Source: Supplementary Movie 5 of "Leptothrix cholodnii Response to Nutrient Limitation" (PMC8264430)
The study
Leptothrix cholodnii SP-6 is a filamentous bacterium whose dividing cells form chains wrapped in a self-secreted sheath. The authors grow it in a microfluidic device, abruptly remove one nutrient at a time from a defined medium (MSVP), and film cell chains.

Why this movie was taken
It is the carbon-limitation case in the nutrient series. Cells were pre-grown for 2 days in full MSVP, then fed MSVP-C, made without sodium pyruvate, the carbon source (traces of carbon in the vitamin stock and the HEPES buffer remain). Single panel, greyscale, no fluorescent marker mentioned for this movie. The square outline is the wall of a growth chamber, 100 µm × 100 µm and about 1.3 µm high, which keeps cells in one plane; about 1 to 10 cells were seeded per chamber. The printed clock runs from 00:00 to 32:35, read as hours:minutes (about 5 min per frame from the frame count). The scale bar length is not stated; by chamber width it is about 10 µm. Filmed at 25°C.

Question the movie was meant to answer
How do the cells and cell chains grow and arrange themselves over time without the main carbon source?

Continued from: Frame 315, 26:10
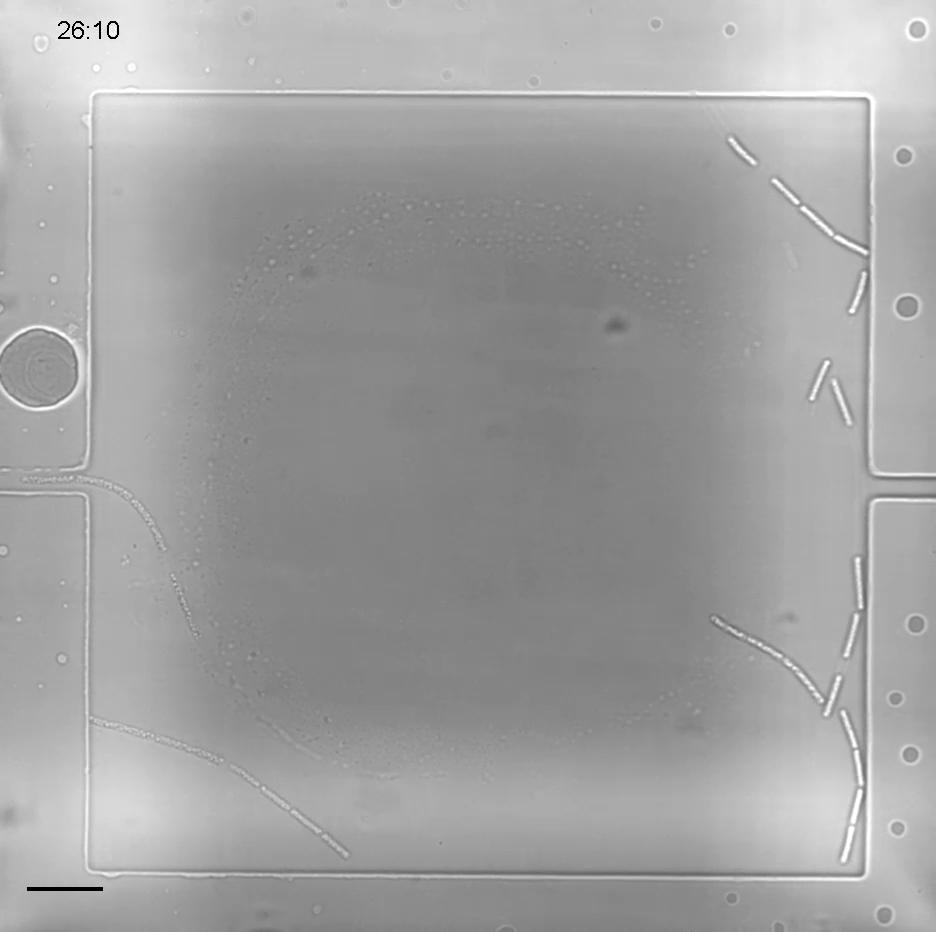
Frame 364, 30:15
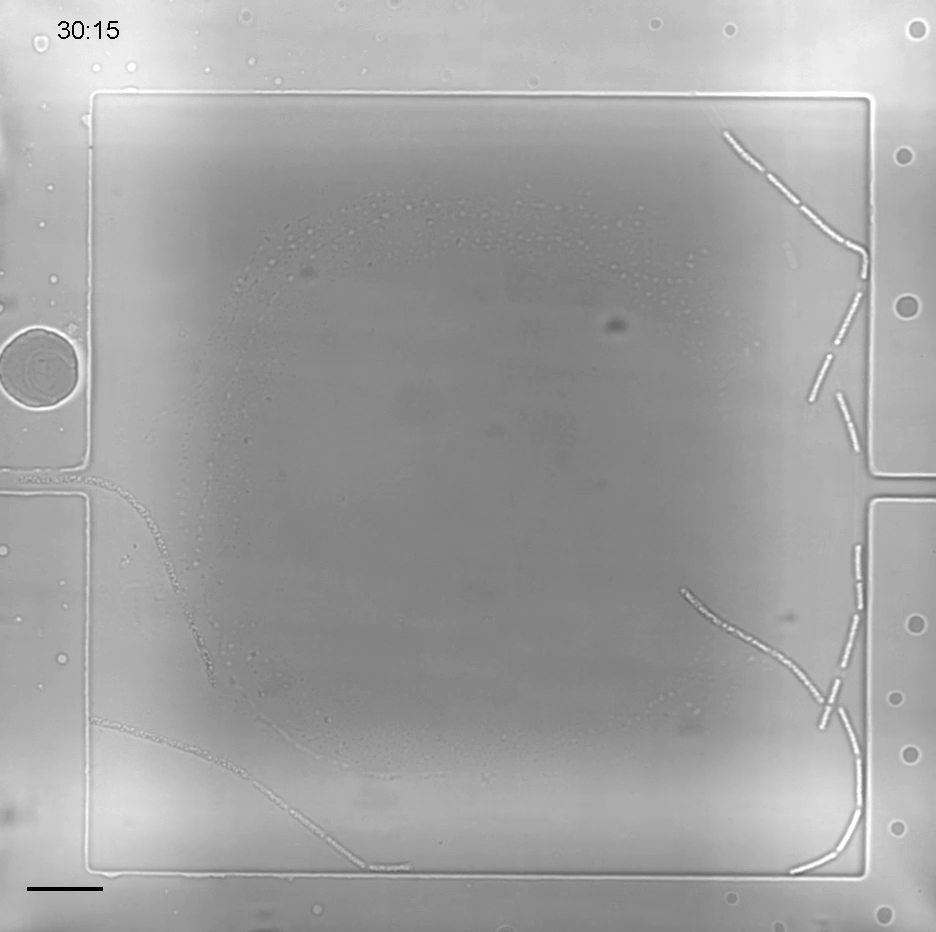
The cells still elongate, most by about 20 to 30% in four hours, so carbon supply, from traces and probably reserves, continues to support growth. With chain ends blocked, this growth narrows gaps and bends chains. The upper-right tip cell's retreat has ended: its outer end moves only about 1 µm as both neighbours grow, narrowing their gap from 3 to 1 µm. The channel chain's outer gap narrows too, from about 4 to 2.5 µm, but remains open.

Three chains turn where they meet walls. The upper-right wall cell bends sharply along the side wall, while the lower-left and lower-right tips reach the bottom wall and follow it. Their cells remain in file, showing flexibility and joints that withstand moderate compression, probably aided by the sheath.

Between about 26:50 and 27:30 the cell below the upper-right chain slides back down and lines up with its neighbour, probably pushed or carried by flow. Division continues: mid-gaps appear in the uppermost lower-right wall cell and, by about 30:05, in the cell lying between the lower-right halves. Granular contents persist, giving no clear sign of exhausted reserves.

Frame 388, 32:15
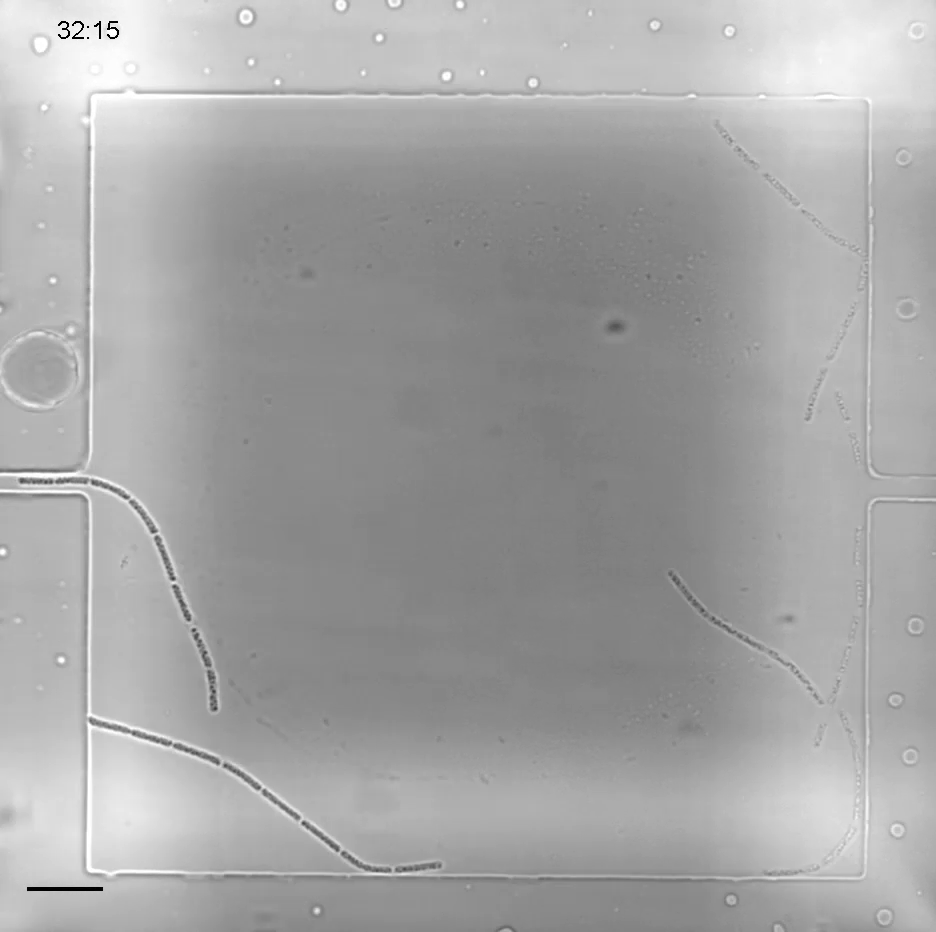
The cells still grow and divide after 32 hours without pyruvate. The lower-left chain lengthens by about 8% in two hours, to roughly 50 µm, so trace carbon and probably reserves still pay for biomass. The channel chain's tip advances about 3 µm, and its outer gap narrows from about 2.5 to 1 µm as neighbouring cells elongate. A focus change reveals closely spaced junctions within both left-hand chains, which should not be read as a burst of division; it also makes the right-hand cells look faint, not lysed or depleted.

On the right, before that focus change, several divisions are real. New mid-gaps appear between about 30:50 and 31:15 in a right-wall cell, the cell above the right channel and the upper cell of the middle pair. Daughters then behave differently. Those above the right channel come nearly 2 µm apart by 32:10, while the middle pair's stay close. The lower daughter of the cell crossing the lower-right halves jumps away around 30:30 and comes to lie more than 2 µm off, with faint paired sheath lines between them.

Left-hand siblings instead remain nearly end to end through bends, perhaps because their sheath holds them more tightly, or because ends blocked by walls keep them pressed together.

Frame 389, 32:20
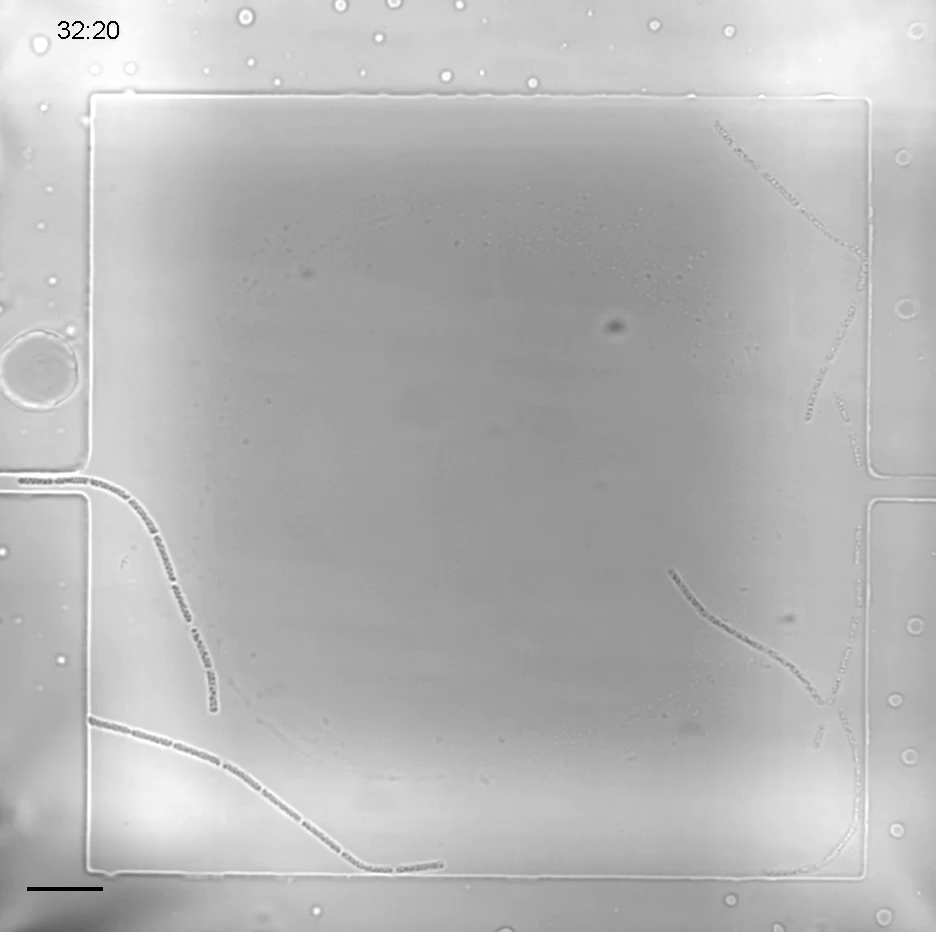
The chains show no resolvable growth, division or separation in these five minutes, which is what such slow metabolism predicts. At the recent pace of about 8% in two hours, the 50 µm lower-left chain should gain only about 0.2 µm. Its free tip creeps along the bottom wall by roughly that much, too little to separate from frame-to-frame flicker.

The joints stay as they were: left-hand siblings remain in file through their bends, the channel chain's outer gap stays near 1 µm, and the recently divided pair above the right channel remains apart. Nothing is snapping or rebounding on this timescale, so any compression in the bent chains is probably balanced by the walls and unseen sheath.

The lower-left cells look paler and smoother, but focus shifts across the chamber, so this is not evidence of granule use. The faint arc beyond the channel chain's tip follows no cell's path and is probably surface residue rather than shed sheath.

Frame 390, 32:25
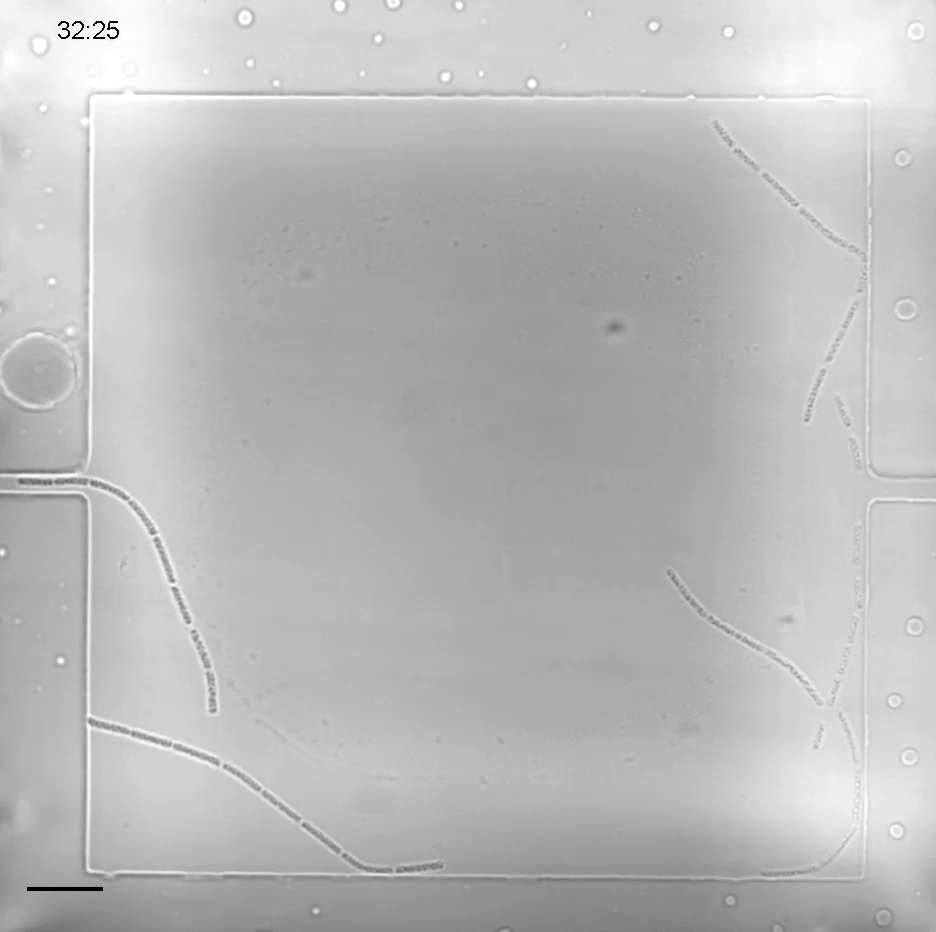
The chains again show no resolvable growth, division or separation in five minutes, as expected for cells that need many hours to double. The left-hand siblings stay in file through their bends, the channel chain's outer gap remains near 1 µm, and the pair above the right channel keeps its spacing. The bent chains neither spring back nor slip, so their shapes look mechanically settled on this timescale.

The upper-right cells are now darker and better defined, with granular contents and clearer junctions along the chain, including one near its lower free end. This comes from a focus shift, not new division or refilled stores, but it supports the earlier reading that their faintness was optical: these cells remain intact, with inclusions, after more than 32 hours without pyruvate. If the granules are polyhydroxybutyrate, some reserve probably remains, though how much has been used cannot be judged from this contrast.

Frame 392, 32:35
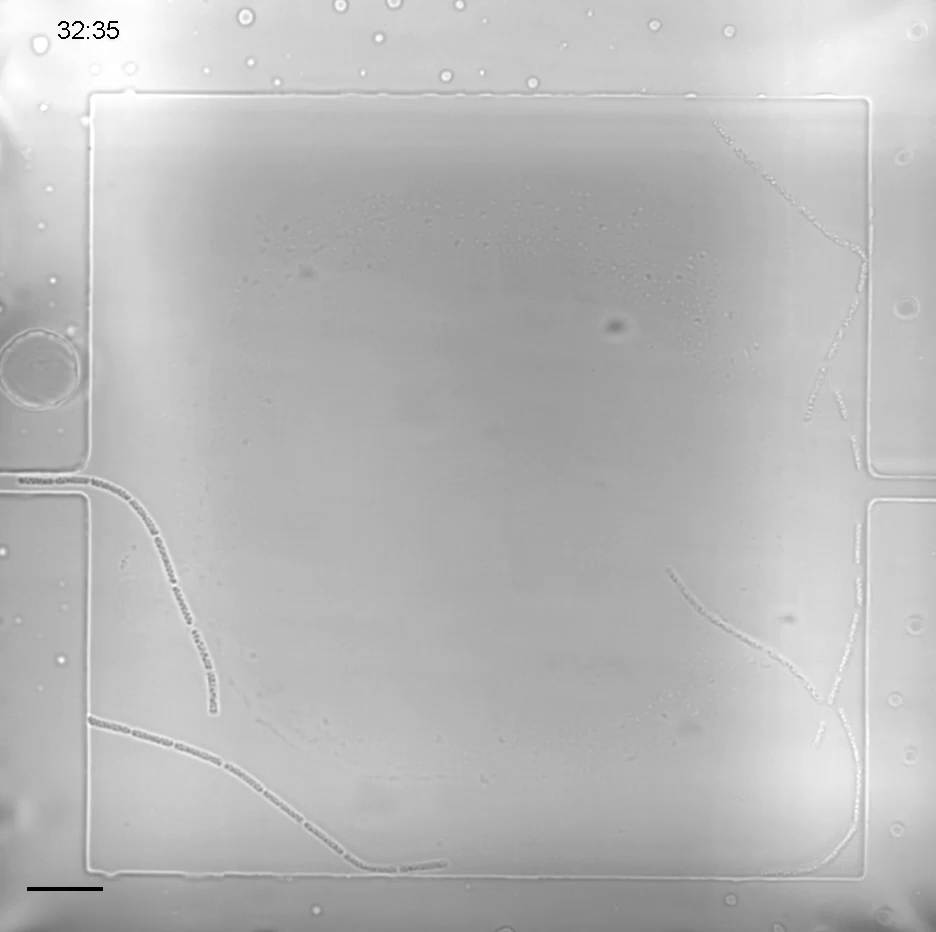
The chains still hold their arrangement over these last ten minutes, with no resolvable division or separation. The lower-left chain's free tip creeps up to about 0.5 µm along the bottom wall while its anchored end stays put, consistent with continued slow elongation but near the limit of resolution. The right-hand cells turn from dark to bright and beaded between 32:30 and 32:35, too abruptly and jointly for metabolism; this is focus, and it hides their junctions without showing granule loss.

Over the whole movie, the lower-left lineage lengthens from about 5 to 50 µm, roughly three doublings without added pyruvate. It slows on the way: its apparent doubling time is about 7 hours over the first ten hours, 10 to 13 mid-movie and about 15 over the last six, although closing gaps and the bottom wall affect the estimate. The lineage above the right channel instead doubles roughly every 15 hours throughout. The faster lineage thus converges on the slower pace, as if it spent a larger reserve and then came to rely on the same trace carbon, though unequal local supply could do the same.

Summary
Leptothrix cholodnii grows by elongating and dividing rods whose daughters remain in file. Without pyruvate, growth continues, probably on trace carbon and stored polymer. At 00:00 the chamber holds a few granule-filled cells and short chains. By 07:40 they have lengthened and several have divided, with sisters about 2 µm apart along the right wall. Between about 12:30 and 18:00, several right-hand daughters separate further, three gaps opening in the same half hour near 16:00. Faint paired lines span the wide gaps, most simply the sheath, now partly empty. By 22:00 separated cells are regrowing toward each other, and between 22:50 and 26:10 one tip cell slides back toward its chain, leaving an empty stretch of sheath. Later, growth against walls narrows gaps and bends chains, which mostly stay in file; a few gaps remain at 32:35. The lower-left lineage grows from about 5 to 50 µm, its doubling time stretching from about 7 to 15 hours, while a right-hand lineage holds near 15. I see no lysis, and the late changes in cell contrast are optical.

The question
Without their main carbon source, the cells keep growing and dividing slowly for over 32 hours, forming a few single-file, flexible chains rather than a dense mat. Daughters may remain close, separate inside their sheath or regrow together, and walls redirect the chains (07:40, 16:15, 22:00, 32:15). The movie itself contains no full-medium control, but in the study's full-medium movie (Supplementary Movie 1) chains double about every two hours and stay continuous, without wide gaps. Carbon loss therefore probably accounts for both the several-fold slower growth and the gaps. The gaps are not specific to carbon, because they also appear in the nitrogen-limited movie (Supplementary Movie 6). One chamber per condition limits this comparison. The movie cannot separate trace carbon from reserves, and without a marker it does not show how much new sheath is made. Focus limits junction counts, especially late.

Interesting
First, cells slide along tracks of empty sheath. The lower-left tip retreats and returns (by 11:35 and 13:50), and the upper-right tip cell slides out and back (22:00 to 26:10), each leaving two parallel lines a cell's width apart. In a related strain, electron microscopy shows thin fibril layers continuing across spaces away from the cells, and the immature sheath is barely distinguishable by light microscopy (PMC5037351). I am fairly confident that a sheath guides the cells, less so about what moves them: growth, flow, pressure or an elastic link. Labelled sheath fibrils, tracer beads and laser cutting of the empty tube would test it.

Second, right-hand daughters separate widely while the lower-left chain becomes mostly continuous. Lineages could differ in sheath or linkage, or one end held by a wall could keep siblings together; the lower-left chain also grew fastest early. I am confident of the difference, not the cause. Sheath-deficient mutants, replicate chambers and flow reversal would help.

Third, granular contents persist although the lower-left lineage grows about tenfold, which should strongly dilute inherited granules. Cells may remake reserves from traces, or the granules may be polyphosphate. My confidence is low because focus alters granule contrast. Nile red and polyphosphate staining over time, a polyhydroxybutyrate-synthesis mutant and a medium free of the trace carbon could distinguish these.

